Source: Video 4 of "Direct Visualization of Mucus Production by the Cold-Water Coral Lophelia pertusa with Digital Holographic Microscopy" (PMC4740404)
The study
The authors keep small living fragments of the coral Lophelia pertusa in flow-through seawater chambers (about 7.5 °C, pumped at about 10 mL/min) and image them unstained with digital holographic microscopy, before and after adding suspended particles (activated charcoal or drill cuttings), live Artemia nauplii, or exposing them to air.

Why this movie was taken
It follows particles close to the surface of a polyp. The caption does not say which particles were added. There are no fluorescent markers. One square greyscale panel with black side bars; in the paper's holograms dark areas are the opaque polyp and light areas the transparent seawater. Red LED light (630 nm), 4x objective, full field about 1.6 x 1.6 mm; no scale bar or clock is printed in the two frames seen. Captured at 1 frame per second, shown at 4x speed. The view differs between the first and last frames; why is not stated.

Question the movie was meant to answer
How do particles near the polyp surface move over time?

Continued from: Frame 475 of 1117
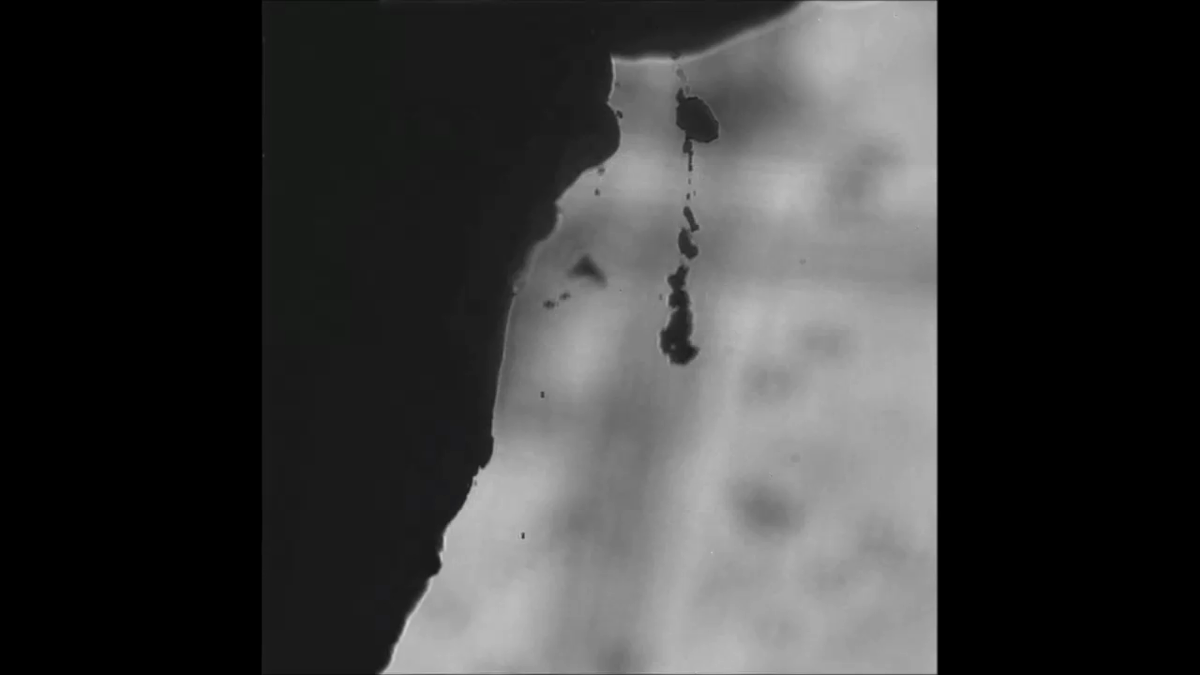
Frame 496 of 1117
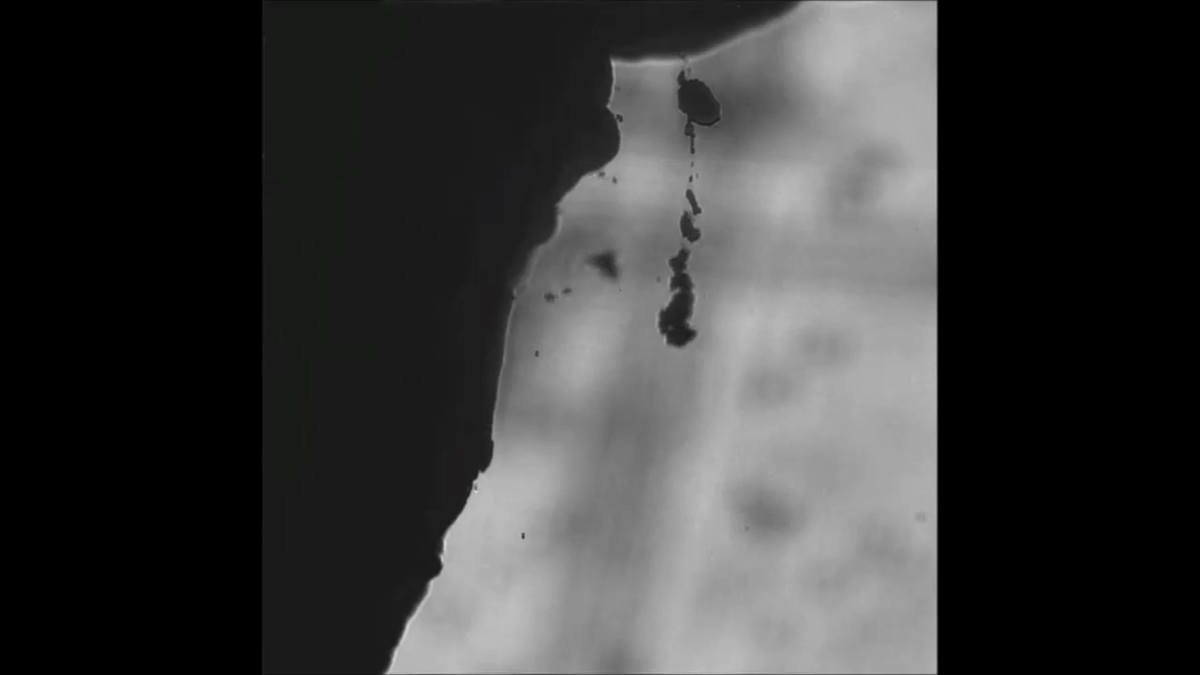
The mucus string has reversed again, this time with the polyp almost stationary in view, so the movement is not caused by the chamber shifting. The load first barely moves against the tissue (under 0.01 mm), then withdraws about 0.06 mm as a unit within a single capture, about one second, and holds there. Clump order and spacing barely change, while the short thread of beads above the large clump shortens and partly disappears behind the tentacle. The attachment therefore behaves like a compliant tether.

Elastic recoil could add to this, but water near the wall suggests a current does much of it. The grain off the lower wall travels about 0.1 mm toward the tentacle, slowly at first, and covers nearly half of that in the same second as the string withdraws. It continues after the string stops, as expected if adhesion or tension restrains the load.

The loose aggregate also jumps in that second, toward the tentacle and away from the wall, moving about 0.04 mm in all. Near the notch, one grain swings outward beside an almost stationary neighbour, perhaps on a short mucus link. Flow probably turns outward there, consistent with a local eddy; whether cilia or the pump drives it is unresolved.

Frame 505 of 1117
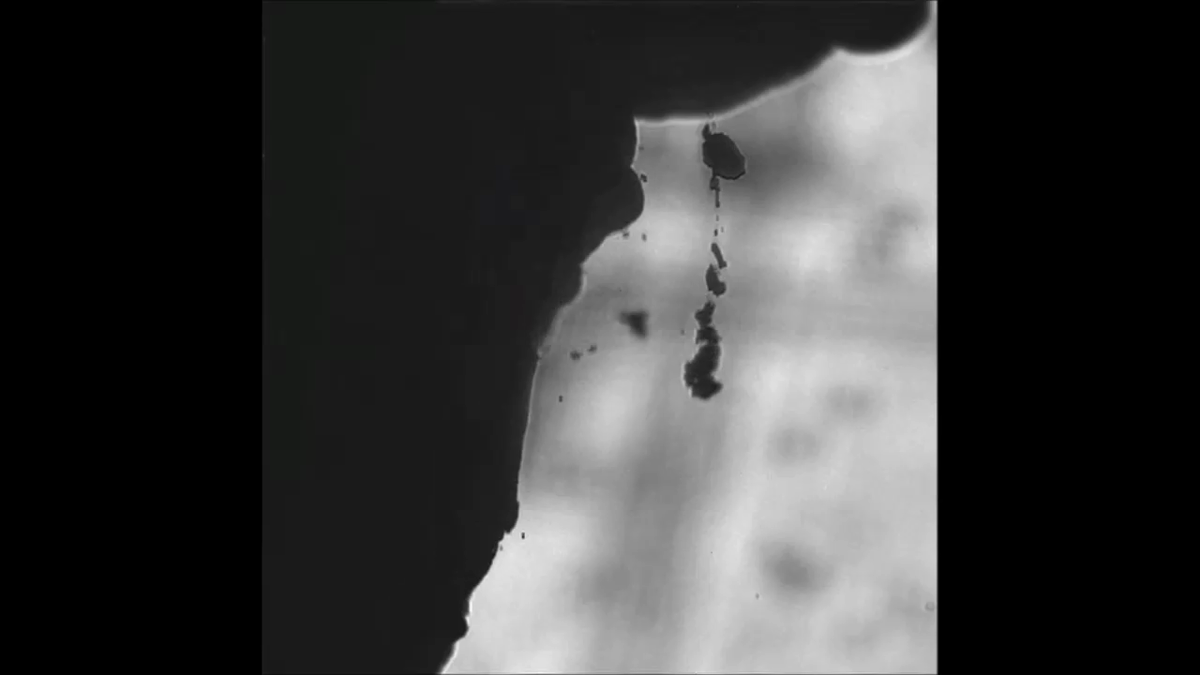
The mucus string is drawing back toward the tentacle again after its brief hold. The chamber or stage moves by about 0.15 mm, bringing more of the tentacle back into view, but measured against the tissue the whole load withdraws about 0.02 mm. Clump order and spacing stay the same, and the visible thread above the large clump shortens by a similar amount, with no sideways slip at its exit point. The tentacle margin keeps its shape, so contraction is an unlikely cause.

The free grain beside the wall moves about 0.04 mm in the same direction, twice as far as the string. That fits a shared current with the load restrained by its tether, although water lagging behind the moving chamber could add to it, and recoil remains possible. The loose aggregate and the outer notch grain drift only about 0.01 mm farther from the tissue, again suggesting uneven flow. The withdrawal comes early; the last couple of frames are essentially identical, probably too close in time to show whether it has ended.

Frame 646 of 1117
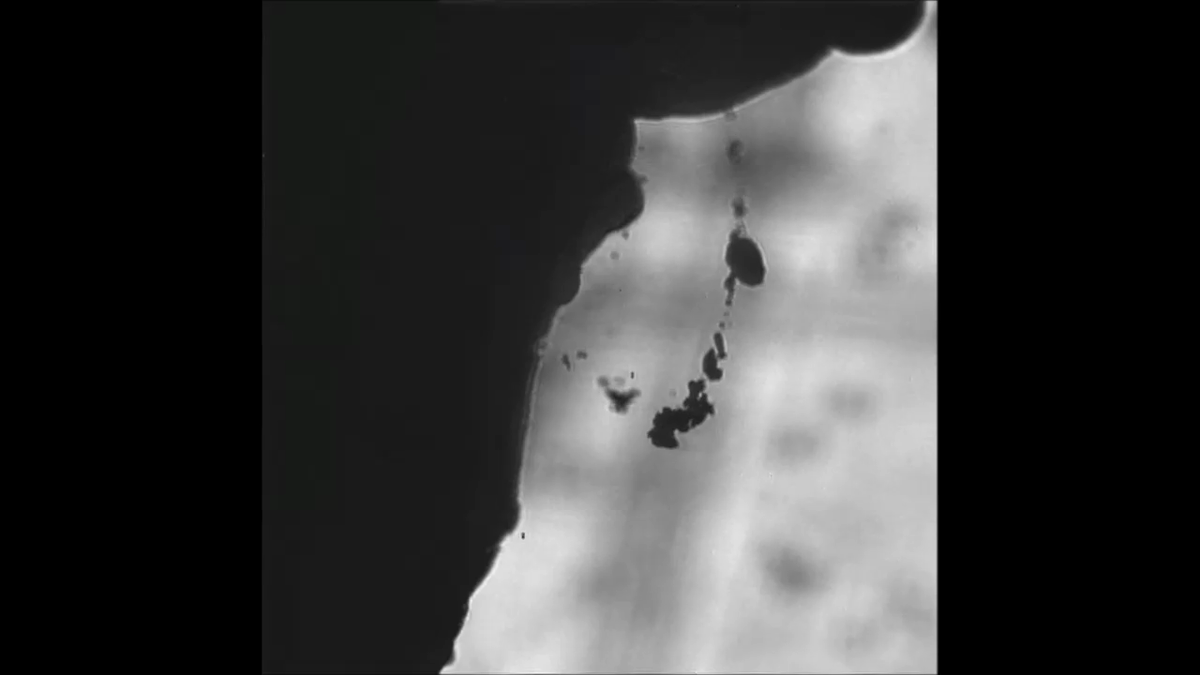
The tentacle is releasing the mucus string again, and the polyp holds still, so the movement is the string's own. The load first slides out about 0.07 mm as a unit, pauses, then resumes at a similar pace. By the end the large clump has advanced about 0.25 mm, with new beads strung behind it as far as the tentacle margin. The exit point slips about 0.04 mm toward the tentacle tip, reversing its earlier direction.

After the pause the free end lags: it advances only about 60% as far as the large clump and swings toward the body wall. The string is bending or tilting in depth, so weight or a pull from its free end alone no longer explains the release. Uneven currents acting along the string probably contribute.

The loose aggregate matches the load's first advance almost step for step, so one current probably drives both. It keeps drifting about 0.06 mm away from the tentacle while the string pauses, as expected if the tether, not a loss of flow, holds the load back. It then stalls and turns nearer the wall, which supports an eddy. The outer notch grain leaves its stationary neighbour, so the short mucus link I suggested looks unlikely or has broken.

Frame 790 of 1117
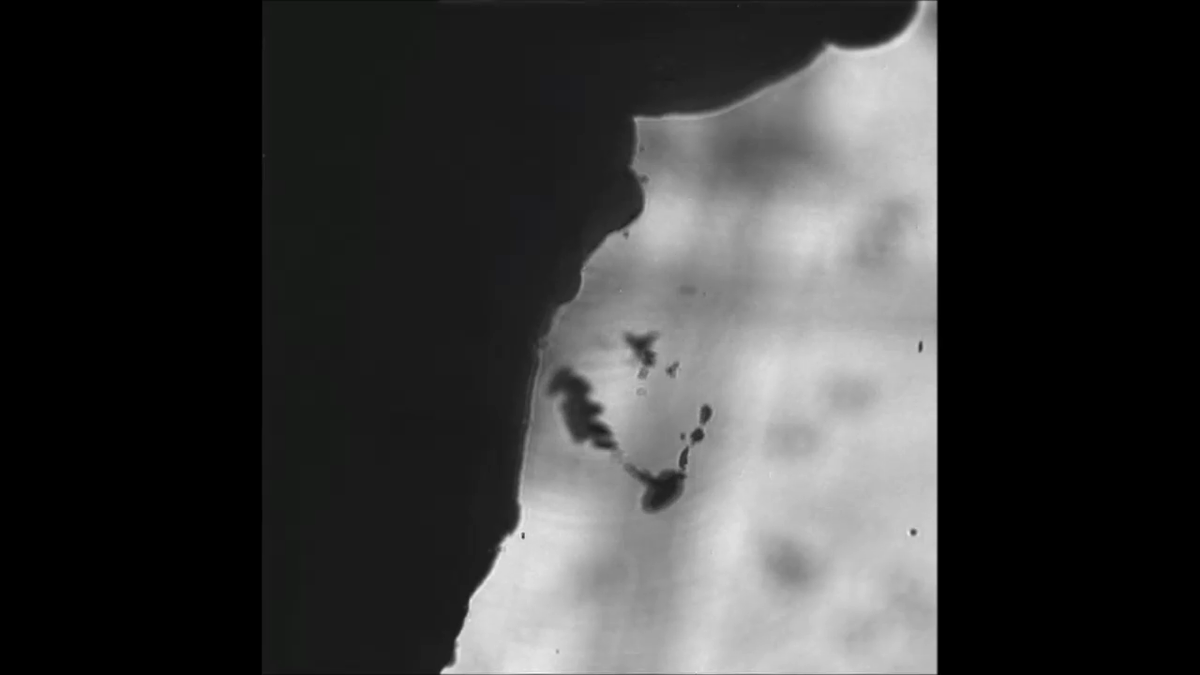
The polyp has probably shed its mucus string. Beads still trail to the tentacle margin through the first half of the interval, then the last visible bead pulls away and ends about 0.7 mm from it, while the body wall stays still and the tentacle shifts only about 0.02 mm. The large clump keeps a fairly steady pace of roughly 0.1 mm per 24 frames. Once clear, the trailing bead covers about twice that and closes on the clump, as expected if a stretched, viscoelastic thread recoils after slipping off or breaking; tilting in depth could add apparent shortening, and clear mucus might still bridge the gap.

The string stays joined but bends into a U: its free end moves toward the body wall, then along it back toward the tentacle. The loose aggregate takes the same turn, then curves outward, strengthening the case for one recirculating eddy, driven by pump or cilia. Such an eddy could return shed waste to the wall. Two grains near the notch stay put and are probably held to the tissue.

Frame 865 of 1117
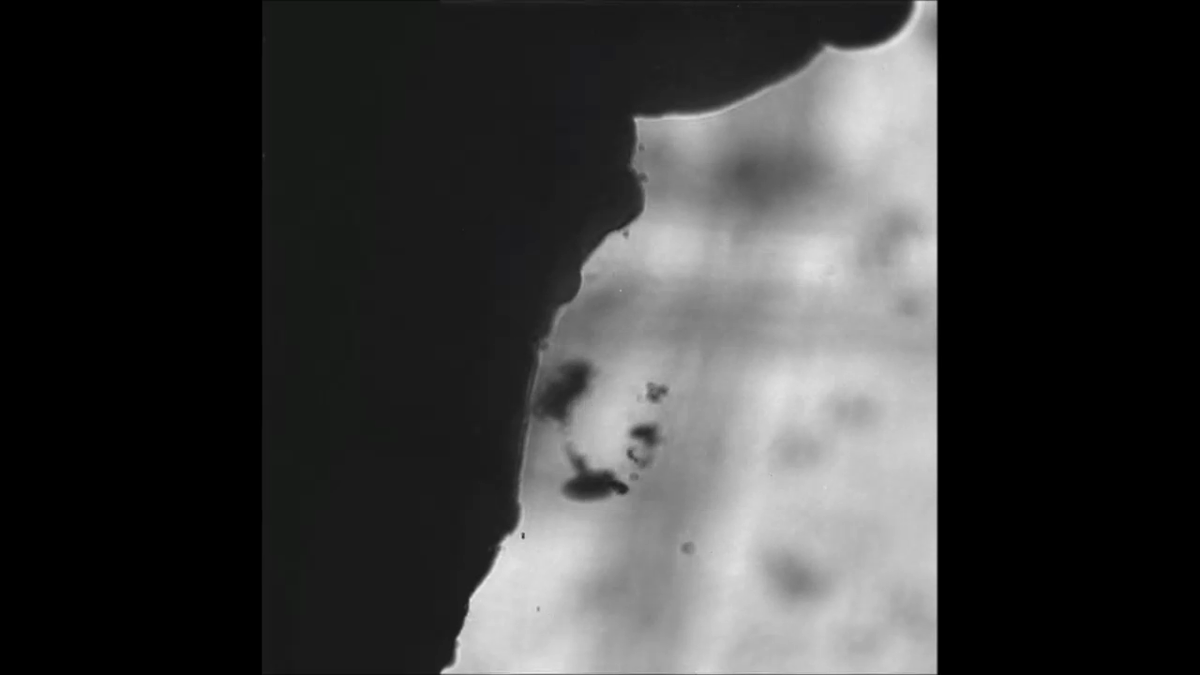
The eddy is carrying the shed mucus string back to the polyp. Its large clump moves about 0.16 mm toward the body wall, while the ragged end turns until it lies against the tissue outline. Contact is likely but unproven, because the two may differ in depth. The string's tail folds onto the large clump, its last bead closing from about 0.2 to 0.07 mm. No visible tether resists this, which strengthens the case for release from the tentacle; the slack mucus may be recoiling, or the flow may be compacting it.

The loose aggregate now travels about 0.2 mm away from the tentacle on the eddy's seaward side, and a small cluster of grains separates behind it, so its binding is weak. A faint body farther out covers about 0.6 mm in the same direction, and specks beyond it move faster still, whereas a speck near the lower wall travels the opposite way. The faster outer water fits pumped flow turning the eddy from outside, but cilia are not excluded: on another coral, Porites lutea, near-tissue vortices 0.2–0.5 mm across formed in flowing water only while cilia beat (PMC7200650). The tissue shows no clear response.

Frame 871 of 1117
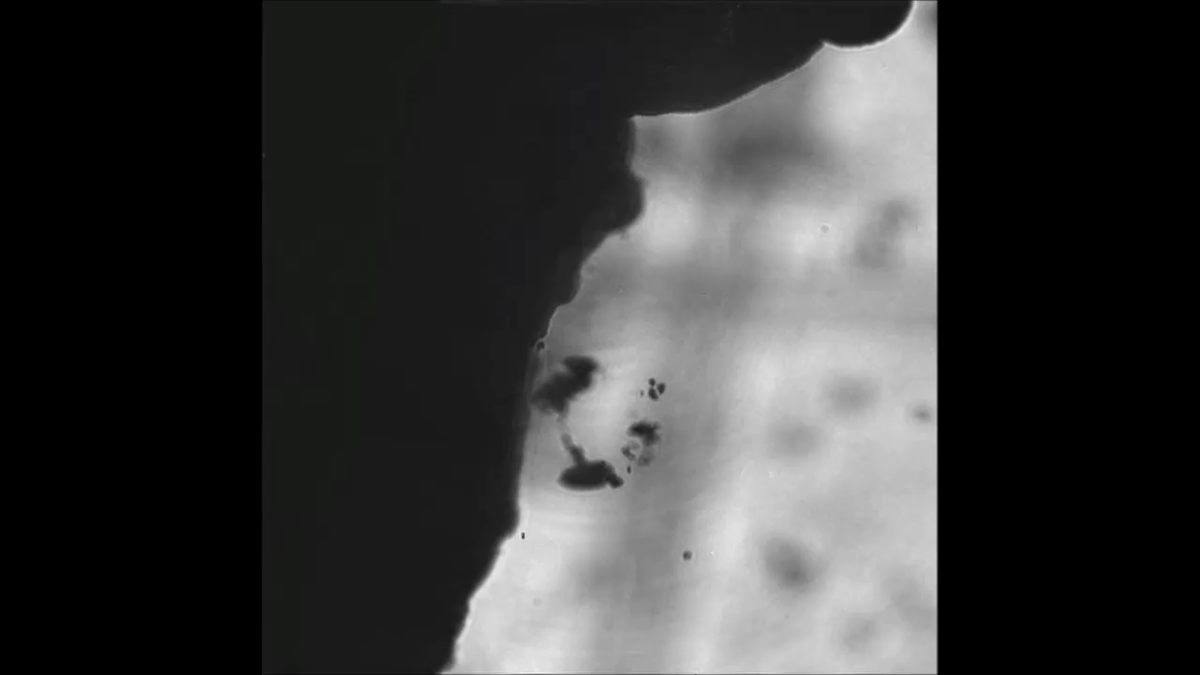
The mucus string still lies folded beside the body wall. The large clump moves about 0.02 mm, mainly back toward the tentacle, and the ragged end still overlaps the tissue outline. The focus has changed, so finer movements are uncertain, but the sharper view shows a narrow, particle-studded bridge between the two clumps. Mucus therefore probably still holds the string together after its release.

The new focus also helps with depth. The clumps, the small cluster and a grain on the wall beside the ragged end are now clearer, while the notch grains fade. The wall grain's sharpness makes contact between string and tissue more plausible, though still unproven; the notch grains have probably lost focus rather than been shed. The cluster resolves into several distinct grains that stay grouped, perhaps in clear mucus.

Near the lower wall, a speck moves about 0.02 mm toward the tentacle while a rounder grain farther out moves a similar distance away, consistent with the eddy persisting. The blurred outer bodies shift the opposite way to before, but refocusing could cause that. The tissue shows no response.

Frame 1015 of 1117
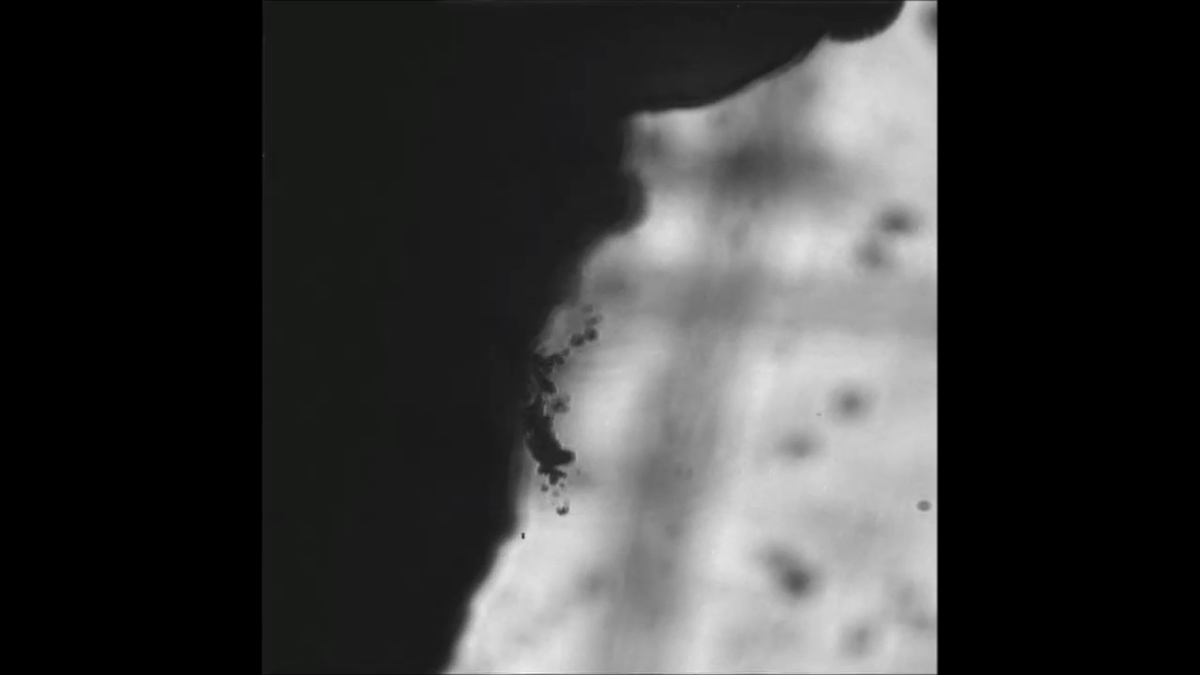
The polyp is taking the shed mucus string back onto, or closely past, its body wall. The large clump leads at a steady 0.05 mm per 24 frames, toward the wall and tentacle, then vanishes into the tissue outline. The ragged clump swings around, unravels and follows, until a broken chain about 0.5 mm long lines the wall, with beads trailing toward the tentacle.

The loose aggregate and small cluster first drift away from the tentacle or linger, then move about 0.2 mm wallward together with the string. A free grain farther out simply continues away from the tentacle. Converging eddy flow could explain this, but the shared timing suggests clear mucus links, with the hidden clump towing the rest by current or cilia. Adhesion remains unproven, since the load is still closing on the wall.

The tissue does not visibly contract. The blurred outer bodies stay fixed, so their earlier shift was probably refocusing, not reversed flow.

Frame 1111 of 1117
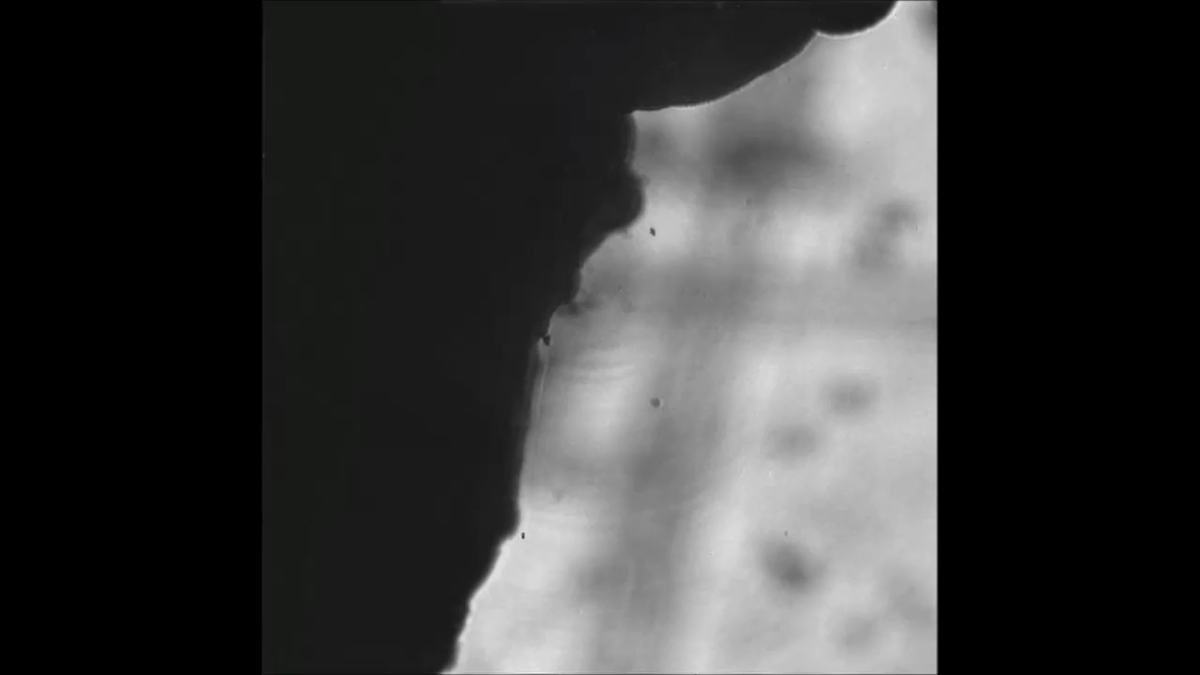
The polyp's water-facing edge has now been almost cleared of the shed mucus load, though the load has gone behind or onto the opaque body rather than away into open water. The large ragged clump keeps closing on the wall by roughly 0.07 mm, breaks into separate visible pieces at the outline, and disappears by mid-interval. It does not re-emerge, so transport around the body, adhesion to its hidden face and ingestion all remain possible.

The trailing beads first hang back, shifting slightly toward the wall and away from the tentacle, and only after about frame 1045 slide roughly 0.08 mm along the wall toward the tentacle while blurring; refocusing onto the wall accounts for some of their fading. One grain stays at the tissue margin while those beads move, so it is probably stuck. A thin line just outside the wall could be a mucus film, but a clear tissue edge or diffraction would look similar.

A free grain farther out drifts about 0.1 mm toward the tentacle, so the wallside current persists. The tissue shows no clear contraction, leaving mucus, flow and perhaps cilia as the likely clearing mechanism.

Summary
The polyp appears to clear particles by binding them in transparent mucus, with water flow and possibly cilia moving the load. The movie shows 149 separate captures, each held for seven or eight frames; at one capture per second it covers about two and a half minutes of real time. At frame 1, particles line up in the gap beside the tentacle base. By frame 145, they pass behind or over the tentacle and a beaded load emerges opposite. The string slides out, stalls near 205, briefly reverses by frame 256, then hangs roughly 0.65 mm or more long at frame 400. It stalls near frame 445, withdraws again around 489–505, and advances by 646. Its last visible link leaves the tentacle between 646 and 790, when the load bends into a U. An eddy carries it to the body wall by 865. Between 871 and 1111 it unravels and disappears into the polyp's outline. No strong contraction accompanies this. View changes near 451–505 are chamber or stage movements.

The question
Partly answered. Particles near this polyp move in two ways. Many travel as one mucus-bound load, keeping order and spacing while advancing, stalling and reversing (frames 145, 256, 400, 475, 496). After release they bend, fold and return to the body wall (790, 865, 1015). Others move separately along curved paths near the wall, a few stay on the tissue, and specks farther out can move oppositely. The two groups are not independent: early on (9–55), at 481–489 and at 511–527, separate grains move or pause in the same seconds as the load, so a fluctuating current probably sets much of the stop-and-go. The movie shows these paths well, but mucus is inferred from shared movement and not seen directly. It does not separate cilia from pumped flow; on another coral, Porites lutea, near-tissue vortices of 0.2–0.5 mm needed beating cilia (PMC7200650). The load's fate is unresolved because it vanishes against opaque tissue (1111).

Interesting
First, the string retreated at least twice while keeping its spacing (256, 489–505), and its tail closed up after release (790–865). The mucus may act as a stretchable tether, and at 527–571 the string paused while a separate aggregate kept drifting, as a tether would allow. Recoil itself is less certain: the later retreat was shared by separate grains, and the earlier one coincided with a large body, possibly a swimmer, passing close by in view. Stopping the pump and tracking recoil in three dimensions would test this.

Second, shed waste returned to the polyp (790–1111). Detachment from a tentacle may therefore not remove sediment, and return might even allow feeding. Return to its outline is clear, but contact and ingestion are not. Varying flow speed, viewing from a second angle and checking the mouth and gut for marked particles would help.

Third, between frames 1 and 400 the upper projection extended about 0.15 mm while the tentacle below shortened about 0.07 mm. They may be controlled separately, perhaps in response to the load. Opposite movement is fairly certain; a response is a guess. Comparing tentacles with and without particles would test it.

